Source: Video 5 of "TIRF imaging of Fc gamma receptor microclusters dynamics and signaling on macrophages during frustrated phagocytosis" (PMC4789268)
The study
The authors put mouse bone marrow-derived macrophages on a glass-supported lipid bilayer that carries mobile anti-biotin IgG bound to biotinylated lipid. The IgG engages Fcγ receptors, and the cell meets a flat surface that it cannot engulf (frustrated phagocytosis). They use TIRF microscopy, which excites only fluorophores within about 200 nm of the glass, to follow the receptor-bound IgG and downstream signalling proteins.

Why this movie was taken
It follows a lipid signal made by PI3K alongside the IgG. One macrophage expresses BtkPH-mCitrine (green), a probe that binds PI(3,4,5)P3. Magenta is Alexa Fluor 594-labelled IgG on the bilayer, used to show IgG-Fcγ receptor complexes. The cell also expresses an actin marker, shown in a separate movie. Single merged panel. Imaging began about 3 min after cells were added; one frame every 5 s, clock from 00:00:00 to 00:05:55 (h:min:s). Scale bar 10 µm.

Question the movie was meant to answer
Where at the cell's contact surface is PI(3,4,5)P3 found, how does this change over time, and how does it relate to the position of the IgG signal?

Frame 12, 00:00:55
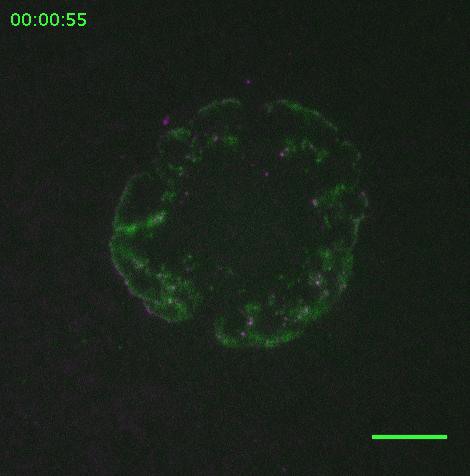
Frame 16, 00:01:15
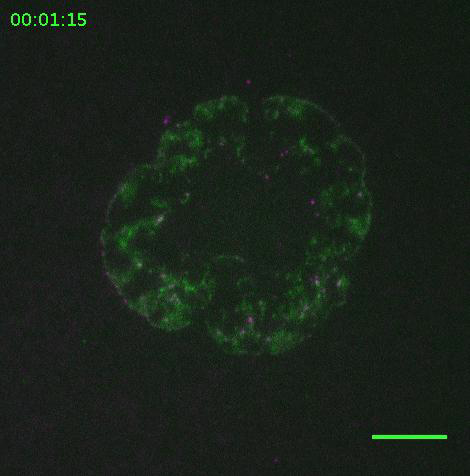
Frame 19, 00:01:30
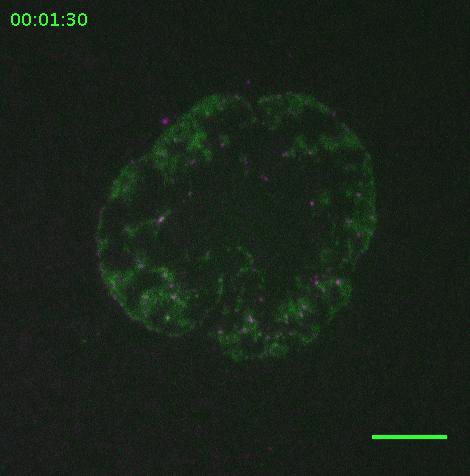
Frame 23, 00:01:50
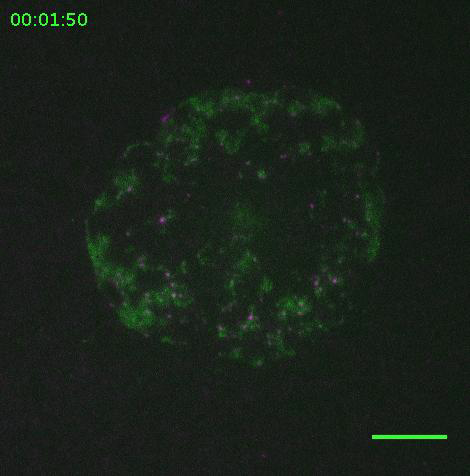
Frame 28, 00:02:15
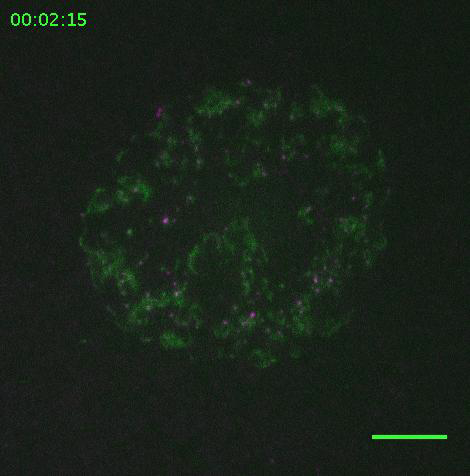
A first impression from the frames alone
Thin travelling BtkPH arc and arch, poor in IgG, arise behind the last open cleft of the spreading edge. Seen: a fine BtkPH line appears at frames 15-17 in a previously dark area, directly inward of the bottom cleft, with limbs running back toward it. It breaks into spots and patches. An arch about 8 µm wide then surrounds a probe-poor interior (frames 25-29), and its crest shifts toward the cell centre. Little concentrated IgG lies on it. Inference: it could be a PI3K-actin wave, as circular actin waves with phosphoinositide zones are reported in other macrophages on IgG-coated glass. The position behind the cleft suggests an alternative: the line is the border of a poorly attached pocket left as the pseudopods close around the cleft. If it is a wave, PI(3,4,5)P3 is propagating without local receptor clustering.

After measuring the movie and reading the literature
Expanding curved lines under a spreading macrophage
In one macrophage spreading on an antibody-coated bilayer, thin curved lines appear inside the dark middle of its contact and expand, but the movie cannot tell a signalling wave from the rim of a membrane patch near the glass, and its lipid and actin signals cannot be told apart.

What cannot be tested comes first. No membrane marker, separable lipid probe or PI3K inhibition exists for this cell, and it is one cell. So what the line is remains open.

What is seen: as the macrophage spreads, its outer edge forms a ring of pseudopods around a dark centre. Inside that centre, inward of the bottom gap, a thin curved line appears, with contrast about 10.5-11 at frames 16-17 against mostly 1-2 in empty places. It starts earlier than reported, as a spot at frame 10, and moves inward at about 4.5 µm/min until about frame 30. A second, closed ring grows from its own spot and meets the arc at about frames 18-20. The later arch follows this meeting. A faint U behind the top notch is no stronger than the largest null values, so a rule linking lines to clefts rests on one cleft.

Is it a PI(3,4,5)P3 wave? Two things prevent an answer. First, BtkPH and actin images agree almost to the noise limit (r 0.982-0.987, approximate ceiling 0.984-0.989). The paper names mCitrine and GFP tags, which overlap, so bleed-through is possible, though untested. Second, in one other cell a plain membrane dye draws thin travelling arcs inside the contact, one at 8.6 µm/min. Such lines can reflect membrane height rather than lipid signalling.

I therefore lean to the rim of a membrane patch near the glass (about 50%) over a self-organised PI3K-actin wave (about 38%); both may hold, because waves can carry height changes. Several measurements go against my lean. Signal behind the arc rises in the BtkPH channel (paired gain 0.90 +/- 0.26) but not in actin (0.31 +/- 0.47), not behind the DiI arc (-0.02 +/- 0.59), and not consistently inside the closed ring. No arcs were seen in the cell without IgG, but by eye only: an automatic count did not separate the movies.

The cleft-pocket idea is weak: the seed precedes closure and the line moves away from the cleft. 'Poor in IgG' is unresolved: no puncta, a faint line, and two corrections that disagree.

The source prints the arch at 140 s without comment and calls the dye arcs ruffles and pseudopods. Circular actin waves in macrophages on IgG are already in print. What remains is a small, real, single-cell example of a known kind, and a caution about the two probes.

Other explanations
1. Self-organised PI3K-actin wave (about 38%). For: growth from spots into an arc and a closed ring, break-up where they meet, no IgG puncta on the front, speed of the same order as the 2.4 µm/min reported for RAW cell actin rings; the post-line step seen only in the BtkPH channel. Against: merging contact patches would look the same; DiI draws similar arcs; BtkPH and actin show no front/back order. The two readings can both hold.
2. Border of a poorly attached pocket left by cleft closure (about 8%). For: the arc lies inward of the bottom cleft. Against: the seed precedes closure, the line moves away from the cleft, and the closed ring starts apart from it. With 1 firm cleft, a cleft rule cannot be tested.
3. Imaging or compression artefact (about 4%). Against: nearly independent background noise at frame 1 (r 0.18) yet the same arc in two files, and no frozen or spliced frames.
Probe caveat: after a 1.5-2 px shift BtkPH and actin correlate at 0.982-0.987, equal to the noise ceiling 0.984-0.989; residual 1.6-1.8 against noise 1.6-1.7; BtkPH against IgG gives 0.65-0.67 (3 frames tested). However, background noise in the two files is itself correlated there (r 0.64-0.70), so the ceiling, which assumes independent noise, is approximate. The paper names BtkPH-mCitrine and lifeact-GFP, an overlapping pair (established knowledge); registration is described, no unmixing in the text read. Bleed-through is possible but untested; true co-localisation is not excluded.

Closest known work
Nearest opened: PMC12111861 (a review of Masters et al., original not opened): RAW cells on IgG glass form ~10 µm circular actin rings in TIRF expanding at 2.4 µm/min, with phosphoinositide zones. Same: IgG, macrophage, TIRF, expanding ventral actin ring. Differs: glass, after 5 min of spreading, ~10% of cells, oscillating, PI(3,4)P2 interior. Left as new: only that small arc/ring lines occur in one primary macrophage on a mobile IgG bilayer during early spreading.
PMC6425032 (opened): circular punctate adhesive actin waves in frustrated phagocytosis, with membrane lifting around adhesions seen by membrane marker in TIRF. Differs: punctate Fc receptor adhesions, no BtkPH arc.
PMC5762918 (opened): ventral F-BAR waves in Fc receptor-stimulated cells with membrane height changes by interference contrast. Shows that a wave can carry a height change; waves much faster than actin waves.
Abstract only: PMC2851664 (Dictyostelium actin waves like phagocytic cups); PMC7614961 (PIP3 domains expanding from small origins); PMC11217499 (DiI shows topography mimicking protein clusters).

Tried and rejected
IgG on the arc: enriched by local median, not enriched after low-pass; no claim. Contact step: positive in BtkPH after a gradient control, absent in actin, in the DiI arc and in the closed ring; weak, no longer used as main support. Long-ridge count in Videos 2 and 3: did not discriminate, so discarded; visual check instead. Actin/BtkPH lag: the 1-2 px offset is a fixed registration shift. Ring growth rate: BtkPH fits unstable; actin radius 7.5, 8.5, 10 px at frames 16-18 only. Top U: at null level. Cleft timing: automatic measure noisy, judged with images. First script failed on an import.

